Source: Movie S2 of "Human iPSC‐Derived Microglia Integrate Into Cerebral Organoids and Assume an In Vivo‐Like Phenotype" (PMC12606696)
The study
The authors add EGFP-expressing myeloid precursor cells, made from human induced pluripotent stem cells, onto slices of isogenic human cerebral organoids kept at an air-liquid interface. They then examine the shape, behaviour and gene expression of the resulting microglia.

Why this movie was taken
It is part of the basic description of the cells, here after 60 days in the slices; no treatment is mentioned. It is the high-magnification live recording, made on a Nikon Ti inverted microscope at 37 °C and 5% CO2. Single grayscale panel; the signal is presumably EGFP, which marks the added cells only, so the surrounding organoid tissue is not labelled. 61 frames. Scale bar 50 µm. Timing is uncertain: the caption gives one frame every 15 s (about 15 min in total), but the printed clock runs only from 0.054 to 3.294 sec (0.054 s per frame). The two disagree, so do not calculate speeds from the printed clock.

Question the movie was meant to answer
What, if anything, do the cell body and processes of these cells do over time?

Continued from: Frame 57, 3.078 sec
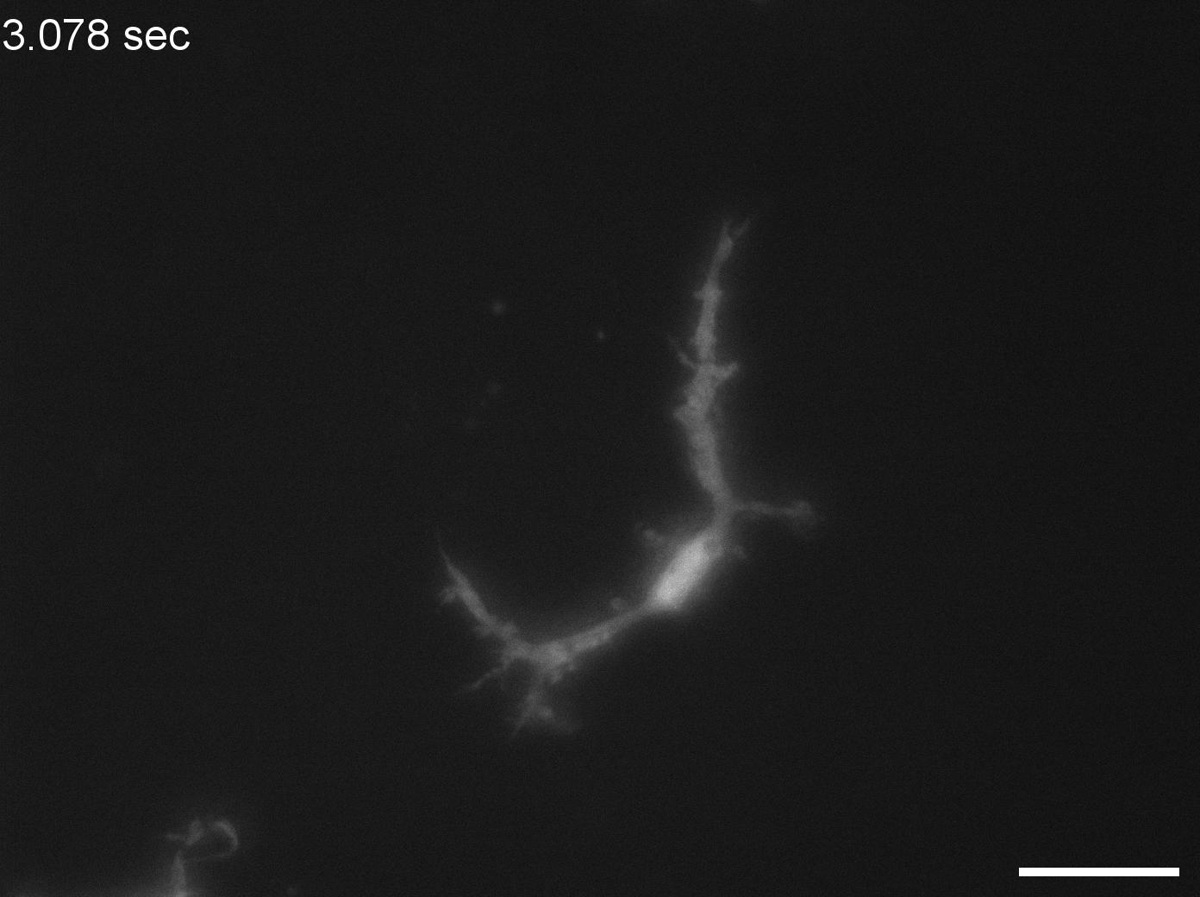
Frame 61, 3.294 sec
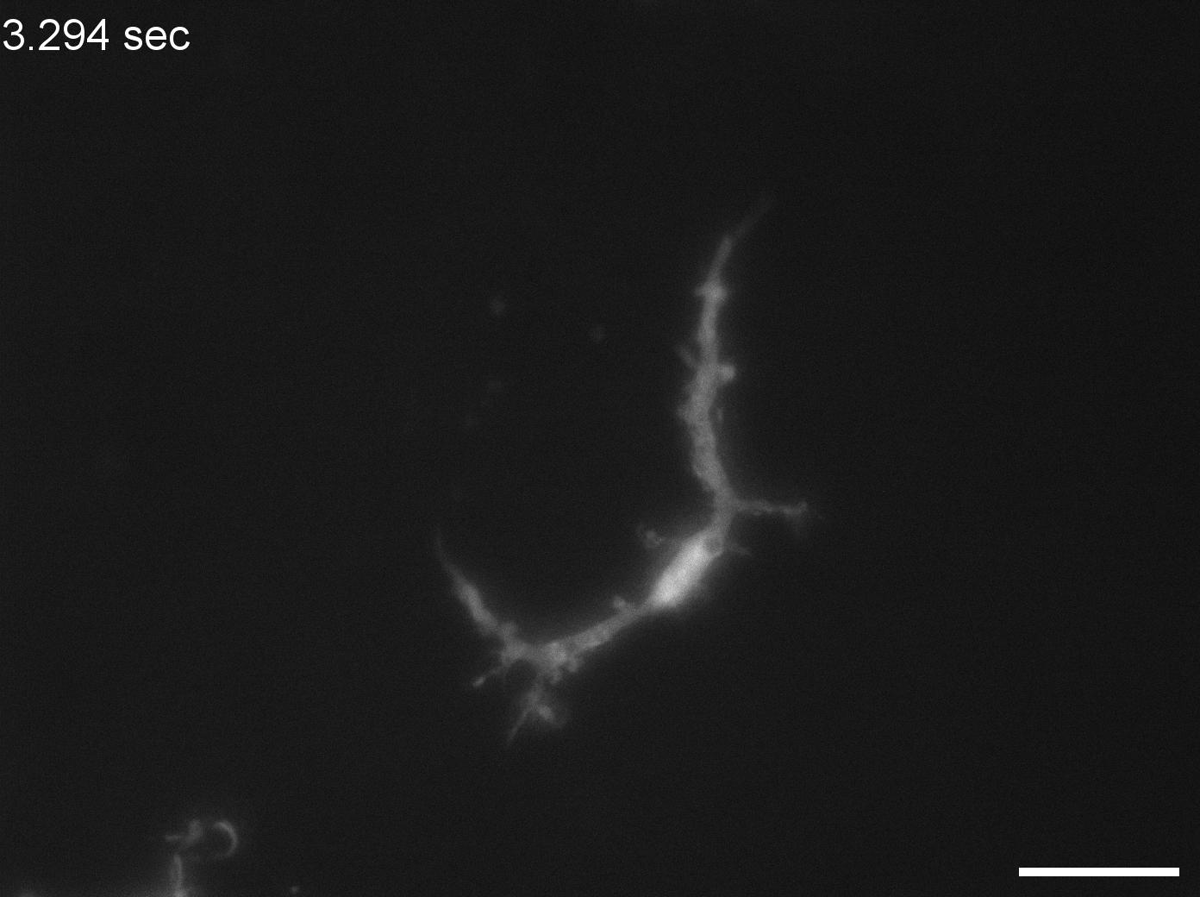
The microglial cell extends again at one trunk end and keeps a new bud near the soma, while its soma stays put; this argues against a lasting cell-wide dip in protrusion. The frilly-end trunk's terminal fork resolves into one dim, tapering process as the fork's main stub is absorbed and its side branch recovers about 7 µm, nearly its earlier reach. Focus also recovers here, so part of that gain is a dim tip becoming visible again. The opposite trunk's thread does not regrow appreciably, and the knob beside it flattens into the shaft. The branched stalk lower down keeps its pointed finger, while its neighbouring spike shortens by about 3 µm and gains a knobbed tip.

The bud on the opposite trunk's shaft, close to the soma, is now seen joined to it and persists. It shows that the cell can start a protrusion from a thick proximal segment and not only from tips. Renewed actin polymerisation at separate sites would explain both the bud and the recovering branch. The EGFP-poor spot at the soma's neck also persists, with no uptake seen.

Over roughly 15 minutes by the caption, the cell has kept its soma in place while its processes repeatedly probed and withdrew, consistent with surveillance without migration.

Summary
The EGFP-labelled microglial cell works as a fixed soma with long trunks whose side branches and tips continually sample nearby tissue. Early on (clock 0.054 to 0.918), it lengthens and withdraws fine fingers at scattered sites. From about 0.7 it also opens broad, veil-like endings, which are prominent by 1.35. By 1.782 the frilly-end trunk has lost roughly 25 µm of its starting length. The veils then fold or resolve into fingers (2.214 to 2.646), partly because focus shifts near 2.3. The opposite trunk's outer fork branch retracts, regrows by 2.214, then shrinks to a knob by about 3.08. At the end the frilly-end fork recovers about 7 µm and a new bud appears on the opposite trunk close to the soma.

Actin assembly and disassembly probably drive the probing, as in other microglia (PMC5783715), with microtubules probably stabilising the trunks; neither is labelled here. Both trunks end shorter than they began, by roughly 25 and 14 µm, so the cell's reach shrinks overall despite the late regrowth. Changes at separate sites fit local sampling better than a response to one source.

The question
The soma keeps its place and elongated form to within about 3 µm, part of it a sideways shift shared with a nearby speck, while the processes extend, retract and change shape. The movie answers this clearly for this cell over this period: comparing 0.054 with 3.294 shows the anchored soma, while 0.918, 1.782 and 2.646 show branch turnover and loss of a trunk tip. It answers only partly how typical this is and what it is for. The study's low-magnification movie at 10 days shows many cells whose processes change while most somas stay near their starting place, so this behaviour is not peculiar to one cell, but that is a younger stage. Here one main cell was followed in one focal plane, speeds depend on uncertain timing, and the unlabelled surroundings hide what the processes touch. Surveillance is therefore a reasonable interpretation, not demonstrated, and slower migration cannot be excluded.

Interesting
1. Both trunks shorten while the frilly-end trunk's middle widens, from about 8 to 11 µm by 2.214, before the focus shift. Cytoplasm may move inward during a partial retraction, perhaps through normal cycling or light stress. Shortening and widening are fairly certain; their cause is not, and the rougher look afterwards may come from focus. Longer z-stacks at different light doses, with a membrane marker, could test this.

2. A round, EGFP-poor spot sits where the soma meets the frilly-end trunk. It becomes distinct at about 2.322, when focus shifts, and remains at 3.294, so it may have been there earlier. It could be a phagosome or vacuole; confidence is low to moderate because a fold could look similar. Lysosomal dyes, pH-sensitive cargo and confocal stacks would distinguish these.

3. The side branch nearest the soma keeps a stalk roughly 25 µm long while its tip repeatedly changes, whereas other branches disappear. Its stalk may be held by microtubules or adhesion. Persistence is fairly certain; the mechanism is a guess. Live tubulin and actin labels, with low-dose nocodazole and labelled neighbours, could test it.

